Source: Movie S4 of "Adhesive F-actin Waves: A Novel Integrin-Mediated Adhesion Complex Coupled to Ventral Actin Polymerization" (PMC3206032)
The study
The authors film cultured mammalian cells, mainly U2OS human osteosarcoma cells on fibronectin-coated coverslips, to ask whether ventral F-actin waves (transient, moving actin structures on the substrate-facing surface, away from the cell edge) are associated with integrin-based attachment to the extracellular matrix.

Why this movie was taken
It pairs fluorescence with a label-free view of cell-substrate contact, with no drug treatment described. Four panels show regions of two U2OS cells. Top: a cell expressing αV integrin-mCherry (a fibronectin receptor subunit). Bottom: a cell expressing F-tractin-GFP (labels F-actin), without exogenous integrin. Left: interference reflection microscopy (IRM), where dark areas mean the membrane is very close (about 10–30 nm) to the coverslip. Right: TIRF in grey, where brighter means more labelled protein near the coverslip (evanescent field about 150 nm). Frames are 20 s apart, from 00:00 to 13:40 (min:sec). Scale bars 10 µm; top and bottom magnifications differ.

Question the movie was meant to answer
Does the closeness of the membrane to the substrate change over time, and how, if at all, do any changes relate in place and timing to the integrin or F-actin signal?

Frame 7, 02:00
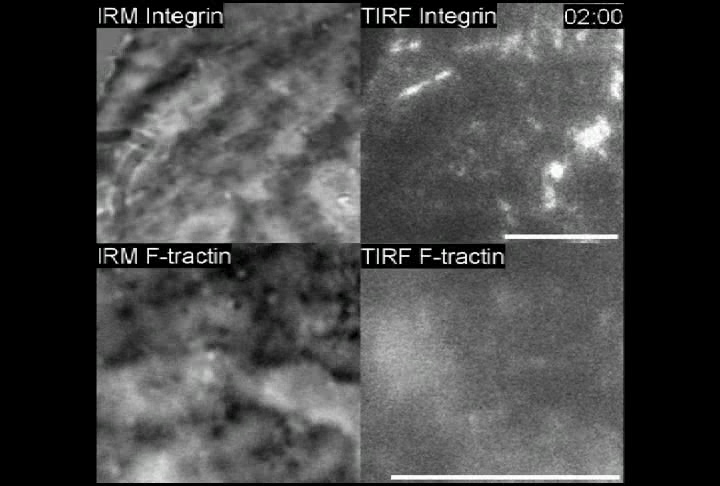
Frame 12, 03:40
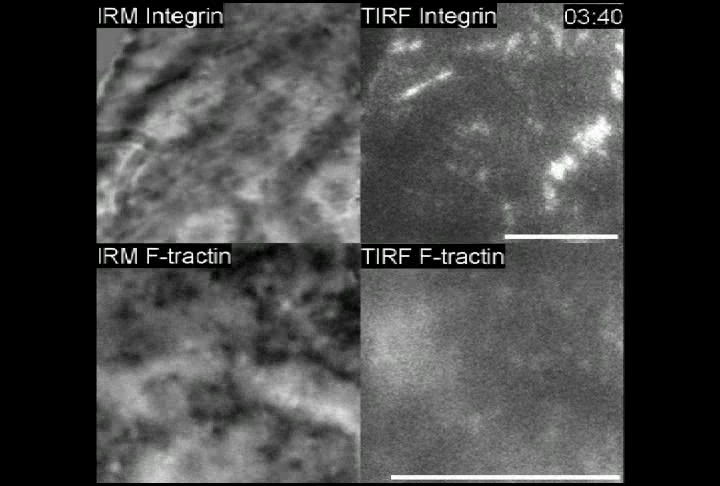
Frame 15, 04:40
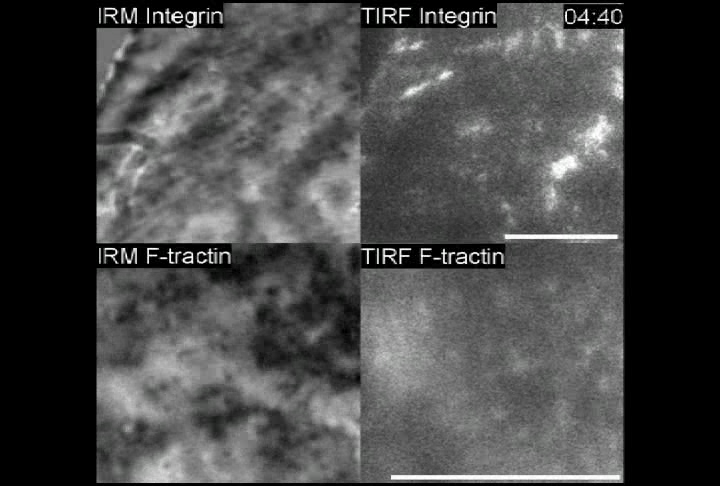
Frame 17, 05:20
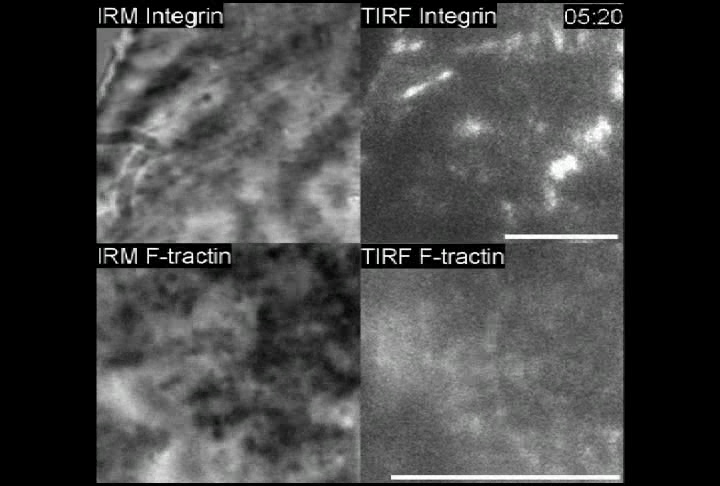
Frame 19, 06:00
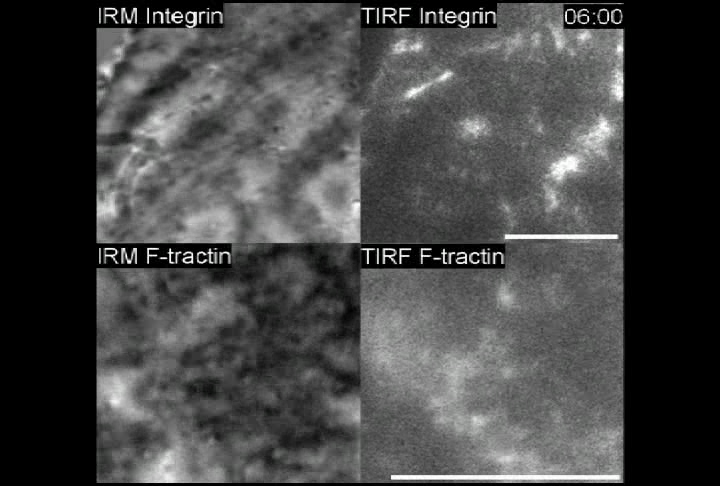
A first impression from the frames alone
Membrane comes close before most αV integrin accumulates, at three separate sites. Frames: at the first site the membrane is close by about 02:00-03:00, while αV condenses at 05:20 and peaks near 07:20. At the edgeward and upper sites the membrane descends by about 09:20 and 10:20, and αV fills mainly after 10:20 and 10:40. Contact at the first site also fades more slowly than αV. This argues against αV clustering as the initial cause of closeness. Inference: actin, another integrin or a different adhesion molecule starts the contact and αV loads it later. Labelled αV may be only part of the integrin, and IRM may detect changes sooner than mCherry does.

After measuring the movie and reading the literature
Membrane nears glass shortly before integrin fills in
At two of three named spots in one cell, the underside reached half of its approach to the glass about 40 to 75 seconds before labelled integrin reached half of its build-up, but integrin was already arriving and the paper itself reports a smaller lag in the same direction.

What cannot be tested comes first. The claim that αV clustering is not the initial cause of closeness needs actin, unlabelled integrin or an αV block in the same cell with IRM. None exists here, and no other movie of the paper pairs IRM with integrin. Cause is open.

What is seen is an order of timing in one cell. At the edgeward and upper sites, 2 of the 3 named, inverted IRM reaches half of its rise before αV does: 54 s and 56 s by sigmoid fit with bootstrap intervals above zero, whatever the registration shift, 65 s and 50 s by cross-correlation, and 36-77 s across threshold methods. An automated count found the same direction in 5 of 5 large αV rises, while 10 weak ones were mixed.

Several results go against a strong reading. The first site has early darkening, but αV leaves baseline at the same time, the darkening partly reverses with local background, the bootstrap spans zero and cross-correlation gives 10 s. Its contact does not fade more slowly at half-fall. At an added fourth site αV is detected first and the lag is 7-44 s. Correlation alone barely exceeds the null.

The order is therefore overlap rather than two steps. When closeness is half complete at the two clear sites, αV is already at 18-30% of its rise, and its onset trails the first darkening by only 0-40 s. Early αV bonds could hold the membrane while more αV loads. Unlabelled integrin, or actin with adaptors, could do so too.

The source paper already reports the sign. αV reaches half-maximum 13.7±16.4 s after IRM (n=19), which it treats as no more than its red-versus-green control. Figure 4B shows a region at zero lag, Figure 4E a bar just below zero, and the legend says simultaneous. It also reports actin before IRM by 48 s and before αV by 83-99 s. Subtracting these means from different cells, which is my inference, places IRM 35-51 s before αV, about when zyxin, VASP and paxillin arrive.

The nearest known work is the source paper itself. A study of immune-cell waves pairs membrane height with a cortical protein but not with integrin in the passages read.

Verdict: a modest, real lead at two sites, longer than the published mean and in the same direction. Only that longer lag is left as new, in one cell, and interest is low.

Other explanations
(1) Actin or adaptors bring the membrane down before any integrin binds (about 10%). For: actin precedes IRM. Against: αV onset is nearly concurrent. LM609 stops integrin waves but not F-actin waves, but IRM was not done there. Untested here.

(2) Unlabelled integrin (β1 or endogenous αV) makes first contact (about 15%). For: F-actin waves stop only when β1 is blocked as well as αVβ3, and IRM waves occur without exogenous integrin. Against: no direct label. Untested.

(3) Measurement offset: slow red reporter, channel order or movie alignment (about 15%). For: tagRFP lagged EGFP by 11.1±13.0 s in the paper's IRM comparison, though 0.83±9.9 s in Table S1; my frame-offset test from drift was inconclusive and the IRM edge drifts about 2 px near 10:00-10:40, when S2 and S3 darken. Against: pairs were captured in rapid succession, registration shifts keep the sign, and S1 fall is 5 s where a fixed offset would show.

(4) IRM texture mistaken for descent: likely contributes at S1 and the weak spots, which are mixed. Unlikely alone at S2 and S3 (range 31 and 38 against null 95th percentile 28 and 26), though S4 (16) and S1 (22) are within the null.

(5) IRM non-linearity: half-IRM need not be half-height (established knowledge). TIRF proximity should make αV look early, not late.

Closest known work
PMC3206032 (source, opened): same experiment and same sign, smaller mean lag, read as simultaneous with integrin pulling the membrane down. What is left as new is only that 2 sites in Movie S4 have a longer lag than the published mean.

PMC5762918 (opened, selected passages): TIRF with surface reflection interference; membrane height lags F-BAR protein in fast immune-cell waves. Same kind of paired measurement, no integrin comparison in the passages read.

PMC2782178 (opened, selected passages): model in which bonds deform the cell-matrix interface and drive integrin clustering; theory only.

PMC4361759 (opened, selected passages): T-cell membrane motions near surfaces; no integrin timing in the passages read. It cites 'How cells tiptoe on adhesive surfaces before sticking', not opened.

Searches found no separate paper timing IRM against αV in ventral waves.

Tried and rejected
Slower fading of contact at S1: not supported. Minutes-long lead at S1: depends on background and registration. Registration error as the cause at S2 and S3: rejected. Spread within a large region as the whole cause: rejected. Frame-offset test from drift: inconclusive. First Movie S1 analysis gave 0 s because grey panels carry the same signal in both colours; replaced. All values rest on 20 s sampling, compressed 8-bit video and one cell.

